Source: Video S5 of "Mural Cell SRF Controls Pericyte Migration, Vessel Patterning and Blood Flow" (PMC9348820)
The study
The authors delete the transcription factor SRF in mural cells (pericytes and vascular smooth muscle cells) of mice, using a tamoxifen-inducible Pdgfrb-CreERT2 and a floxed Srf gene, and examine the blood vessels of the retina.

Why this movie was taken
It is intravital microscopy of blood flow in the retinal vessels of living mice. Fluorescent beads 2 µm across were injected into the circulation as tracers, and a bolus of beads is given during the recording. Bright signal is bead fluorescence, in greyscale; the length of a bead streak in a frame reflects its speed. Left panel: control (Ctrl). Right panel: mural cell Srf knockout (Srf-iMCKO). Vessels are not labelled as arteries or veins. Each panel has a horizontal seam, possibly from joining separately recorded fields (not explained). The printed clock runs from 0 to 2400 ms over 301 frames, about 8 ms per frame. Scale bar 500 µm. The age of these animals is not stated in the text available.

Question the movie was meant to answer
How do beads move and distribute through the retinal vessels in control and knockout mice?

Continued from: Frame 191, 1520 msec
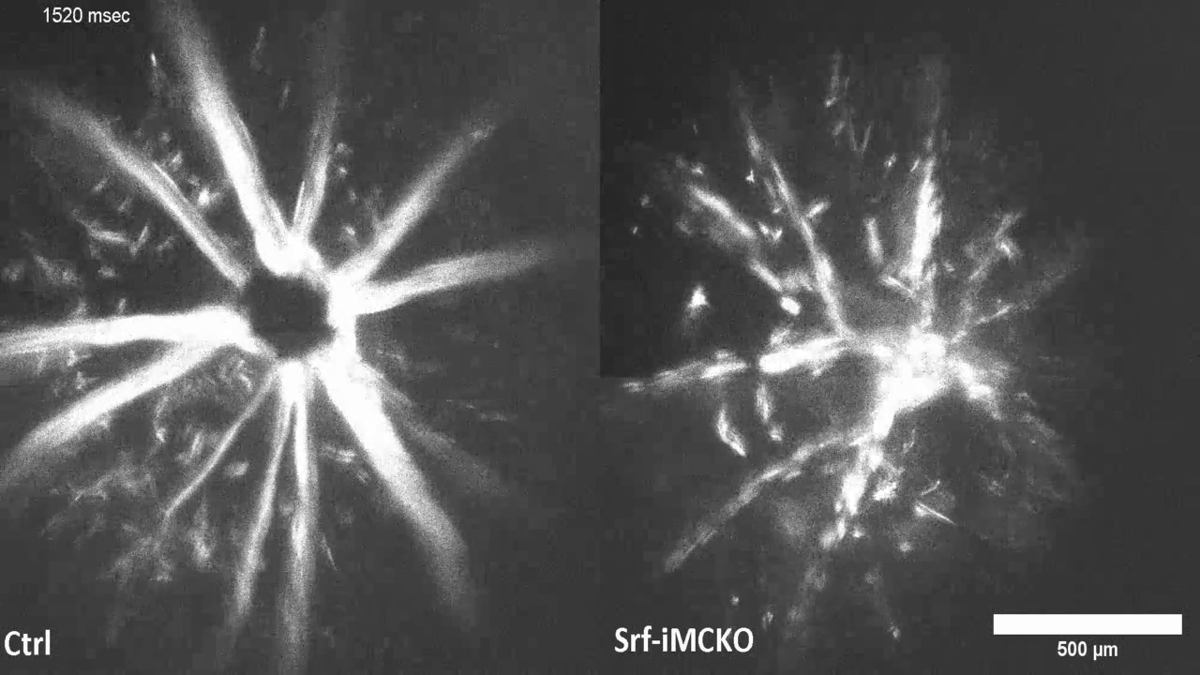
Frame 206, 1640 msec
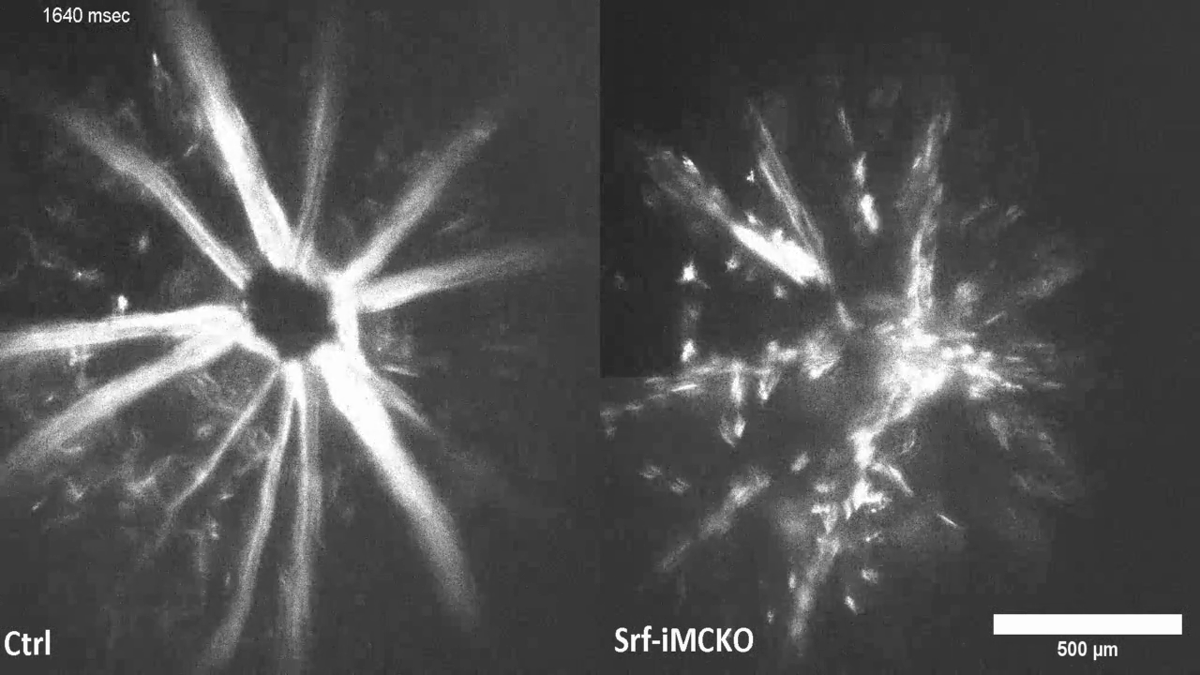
Blood in the knockout's arteries goes through another slow phase and surge. Beads are mostly rounded along the upper, leftward and lower trunks from 1536 to 1584 ms, join into streaks at 1592-1600, and are breaking up again by 1640. This surge comes 120 ms after the one at 1472.

The lower-left vein streaks while the arteries are slow at 1584, shows separate beads at 1600 as they surge, and streaks again by 1616, as a pulse arriving late would make it do. The upper-left vein carries strands at most moments without a clear beat, so its occasional opposition to the arteries is not a steady rhythm. A fine side branch of the lower trunk streaks in step with the surge, so it is probably arterial.

A clump of beads beside the nerve head, next to the root of the leftward trunk, settles between about 1540 and 1600 ms and then holds its place, so some beads have probably become trapped.

The bead mass over the nerve head is brightest at 1584 and fades abruptly at 1600, reviving my idea of systolic flushing.

The control still streams continuously, but marks between its spokes become fainter by 1640, perhaps as small vessels clear tracer.

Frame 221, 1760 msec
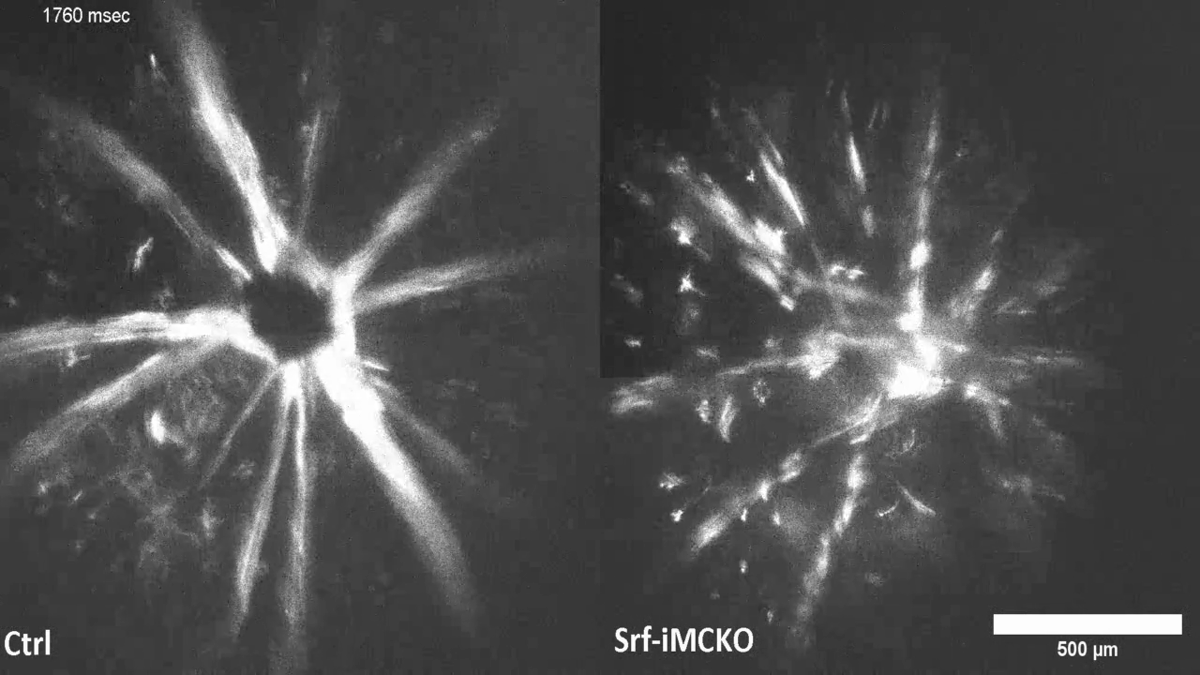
Another heartbeat, probably, drives the knockout's arteries. Beads stay compact from 1664 to 1704 ms, join into streaks in the upper, leftward and lower trunks at 1712, and many have separated again by 1760. This surge comes 120 ms after that at 1592, so the rhythm persists. In the slow phase beads in the leftward trunk still move outward, slowing from about 10 to 5 mm/s. The bead mass over the nerve head is brightest during the slow phase and fades with the surge, as in the previous beat, which strengthens systolic flushing. However, the upper-left and lower-left veins join this mass by curved paths, so it probably also includes venous blood slowing before it leaves the eye.

The clump beside the nerve head and several outlying spots hold position through the beat, suggesting trapped beads or static fluorescence; the clump was absent before about 1540 ms, so beads are the better explanation for it.

The control still streams without break-up, but its upper vertical spoke thins, consistent with tracer clearing from an artery. Winding marks persist between its lower-left spokes, so my suggestion that small vessels were clearing was premature.

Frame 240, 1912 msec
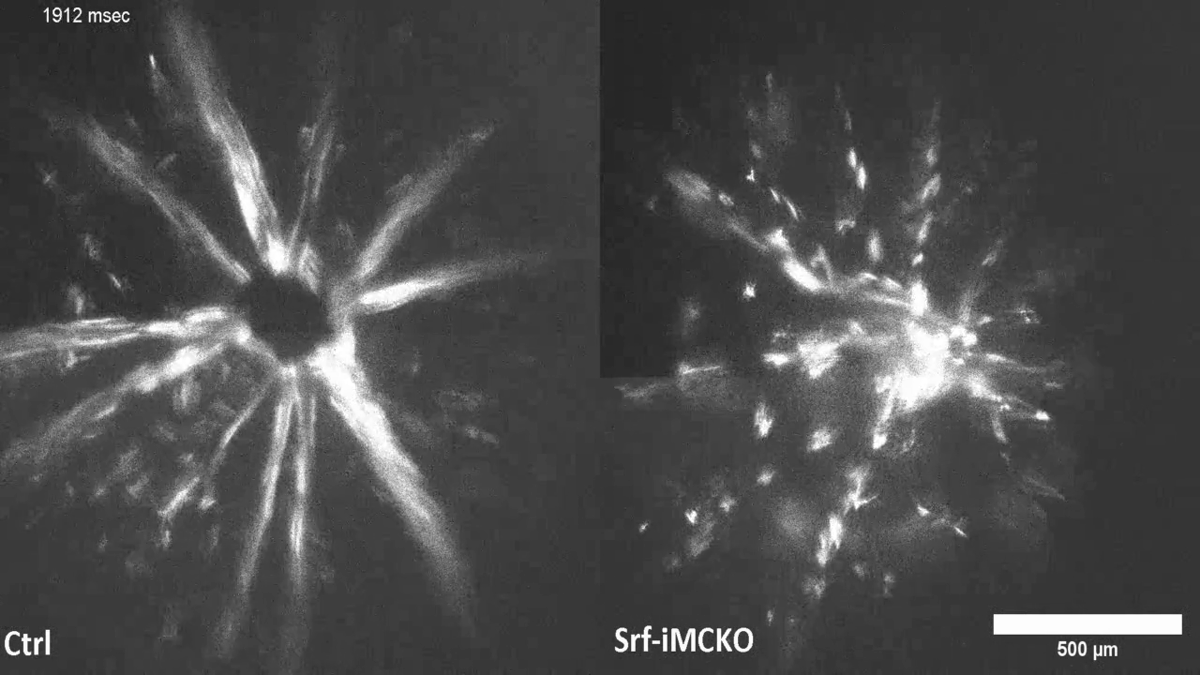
Another heartbeat, probably, passes through the knockout's arteries. Beads slow into rounded dots by 1784-1824 ms, streak along the upper, leftward and lower trunks at 1832, then separate again by 1888-1912. This surge comes 120 ms after the one at 1712. In the slow phase, beads in the leftward trunk still move outward, at roughly 5-10 mm/s, so diastolic flow is reduced but forward.

The veins behave differently from the arteries and from each other. The lower-left vein stays compact at 1840 and streaks by 1864-1872, again behind the arteries. The upper-left vein keeps strands through the surge and forms its most continuous stream toward the nerve head at 1888, with no beat of its own that I can follow. The central mass loosens with the surge and is bright again at 1912, a third beat in this pattern, fitting beads that crowd when flow slows.

The control's major streams persist, but thin into separate strands by 1912, probably because less tracer arrives. Compact beads between its lower-left spokes show slower small-vessel flow there too, so such beads alone do not indicate an Srf defect.

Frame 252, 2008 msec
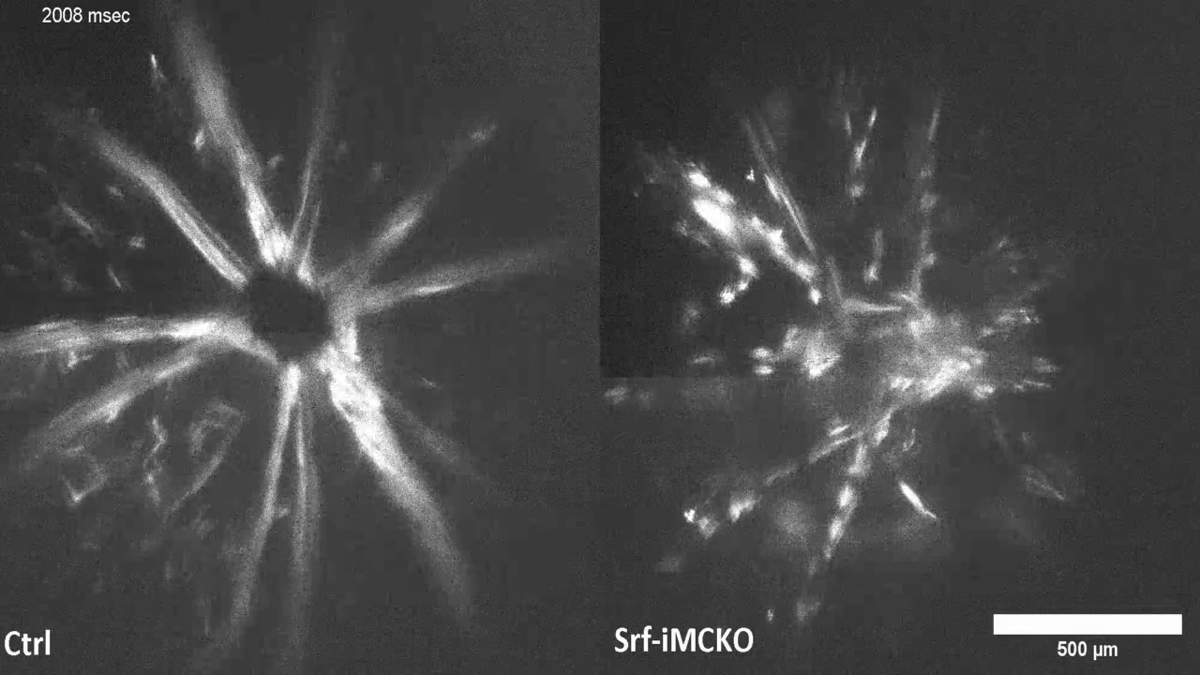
Another heartbeat probably drives the knockout's arteries. Beads stay compact in most trunks until 1952 ms, join into continuous streaks in the upper and lower trunks at 1960, and are breaking up again by 1992-2008. This surge comes 128 ms after the one at 1832, so the rhythm holds. The bead mass over the nerve head fades from 1960 onward, a fourth beat in the same pattern, and is still dimmer at 2008. The leftward trunk also carries few beads by then, suggesting that arterial tracer is running out.

The upper-left vein instead keeps streaming through the arterial slow phase and by 2008 holds bright, clustered beads, as expected of a vessel that fills and empties late. Beads in the lower trunk's side branch move outward at roughly 4-8 mm/s in the slow phase, then streak with the surge at 1960, so the branch is arterial.

The control's streams persist. Between its lower-left spokes, beads trace winding, looping paths by 2008, probably small vessels still being perfused.

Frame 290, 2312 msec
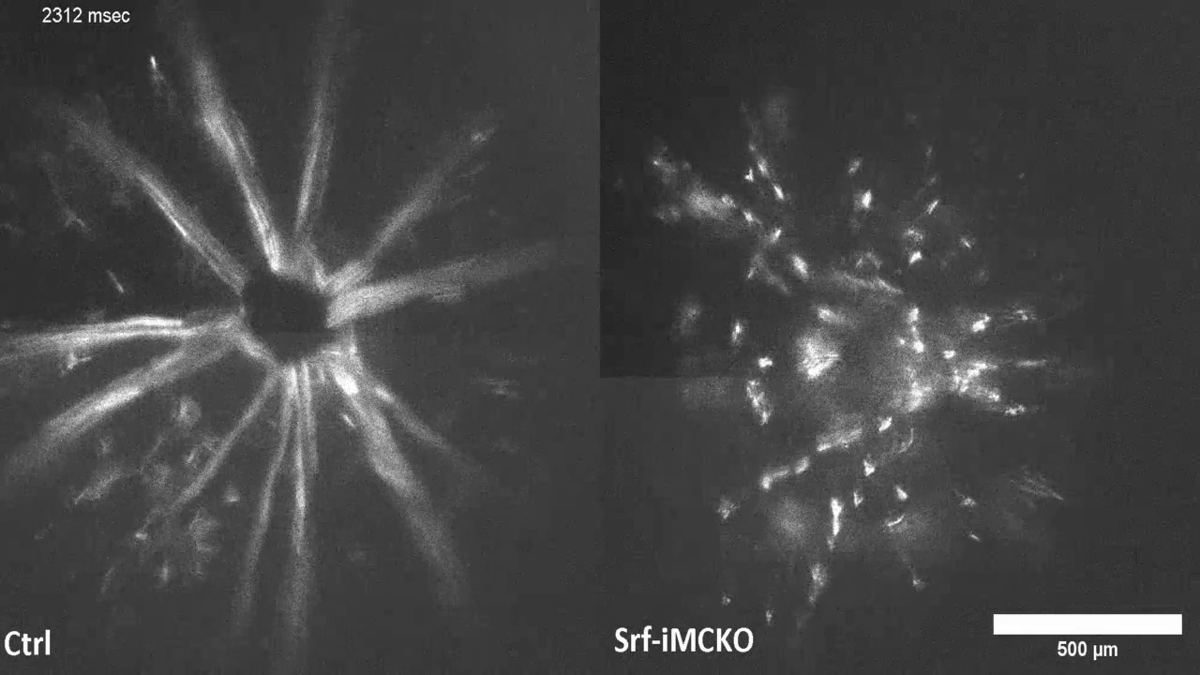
Tracer is washing out of the knockout's arteries while its heartbeat continues and slows slightly. The upper, leftward and lower trunks carry fewer and fewer beads, and their surges at 2080 and 2216 ms come 120 and then 136 ms apart, with beads compact across nearly the whole tree at 2312 before the next. With fewer beads, each run-off can be followed: in the lower trunk beads fall from roughly 14 mm/s near 2128 to about 1 mm/s or less by 2190-2200, so flow there nearly stops at the end of diastole, and in the leftward trunk they slow from about 10 to 4 mm/s between 2264 and 2304. Little forward drive remains between beats, as poor arterial tone would allow, though heart function is unmeasured.

The upper-left vein stays densely loaded and forms a bright stream curving toward the nerve head at 2264 before thinning somewhat by 2312. Late filling and late clearing fit its inward flow. The central bead mass breaks into separate beads by 2312, so reduced tracer, not only systolic flushing, now explains its dimming.

The control keeps continuous streams throughout. Its lower-right vein dims by 2312, as in venous washout, while compact and winding marks persist between the lower-left spokes.

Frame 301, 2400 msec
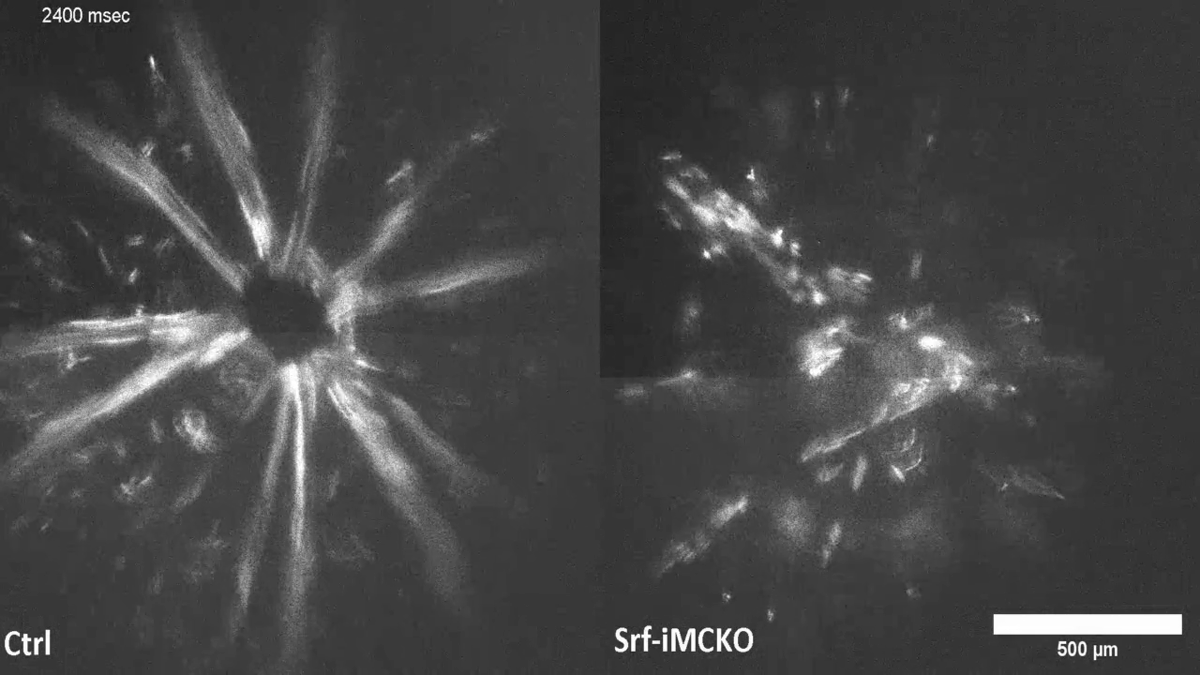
The knockout's arteries pass one more probable heartbeat as their tracer runs out, while the upper-left vein stays loaded. Just before it, beads in the leftward trunk creep outward at only about 2 mm/s. They remain mostly compact until 2344 ms, streak along the lower and upper trunks at 2352, and separate again by 2368. This surge comes 136 ms after the one at 2216, so the beat is slightly slower than earlier. The upper-left vein streams before the surge and holds dense, shorter marks by 2400, still with much of its tracer, when the lower-left vein also carries beads and the upper and lower trunks are nearly empty. Late filling and retention are what veins should show.

The control keeps streaming. Its veins continue to dim, while some early spokes are a little fuller than they were around 2050 ms, perhaps from uneven or returning tracer. Shorter strands appear near its nerve head at 2352 and 2384, but similar ones occur between these times, so they do not show a regular beat. The contrast fits poor damping by SRF-deficient arteries, but with one retina shown per genotype, and no pressure, heart function or diameter measured, the cause remains unproven.

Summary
Retinal arteries carry blood outward from the optic nerve head, capillaries distribute it, and veins return it. Mural cells set arterial tone, and thus resistance and pulse damping. Tracer was sparse in both retinas before about 750 ms; by 896 ms the bolus filled radial trunks in both.

In the control, about six first-filled spokes, probably arteries, carried continuous streams. Three broad spokes that reached half their peak later, at about 1040-1240 ms, carried beads inward, so they are veins.

In the knockout, beads moved outward in the upper, leftward and lower trunks and inward in an upper-left and a lower-left vessel, which separates arteries from veins. The arteries surged together every 104-136 ms (776, 888, 1016, 1136, 1240, 1352-1360, 1472, 1592, 1712, 1832, 1960, 2080, 2216 and 2352 ms), about 500 beats per minute. Sparse beads show the same surges near 220, 336 and 456 ms, so the bolus did not cause them. Between surges beads slowed from about 15-20 mm/s to 2-5 mm/s, and almost to rest in the lower trunk near 2200 ms.

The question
The movie answers partly. Control beads stream almost continuously, without a detectable beat. Knockout beads reach the main trunks, smaller branches and veins, but arterial speed rises within one or two 8 ms frames and runs down over the next 100 ms. Flow is also slower in this knockout: beads in the upper-left vein move at roughly 6-17 mm/s, against 27-45 mm/s in the control's veins on the same scale bar. Absolute values are uncertain, since the control figures exceed published mouse venule means of about 9-17 mm/s [PMC6516827]. Normal mouse arterioles do pulse, more than venules [PMC6516827], so the control's steady look probably includes a detection limit: fast, dense streaks hide modulation. Capillary flow is poorly resolved, and one retina per genotype, without pressure, heart function or diameter, cannot show that lost arterial tone is the cause.

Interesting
First, the pulse reaches the knockout's veins unequally. The lower-left vein follows the arteries by about 16 ms on average, while the upper-left vein shows no clear beat. A wide or direct path might pass the pulse to one vein, and arteriovenous shunts are reported in severely affected Srf mutants [PMC10454173], but none is visible here. I am fairly sure of the lag, less of its cause. Line scans in identified vessels with ECG would test it.

Second, tracer took longer to reach the knockout's veins, roughly 300-400 ms after its arteries against about 70-260 ms in the control. Dilated, slow vessels could explain this, since dilation is reported in these mice [PMC10454173], but injection sharpness may differ. Confidence is moderate; recording the bolus in a feeding artery in several animals would help.

Third, beads crowd over the knockout's optic nerve head and, after about 1280 ms, dim within a frame or two of each surge, whereas the control's centre stays dark. Beads also settle as a fixed clump beside the nerve head near 1540-1600 ms. Slow central vessels would favour both, but focus and anatomy could differ. Confidence is low; depth-resolved angiography would distinguish these.

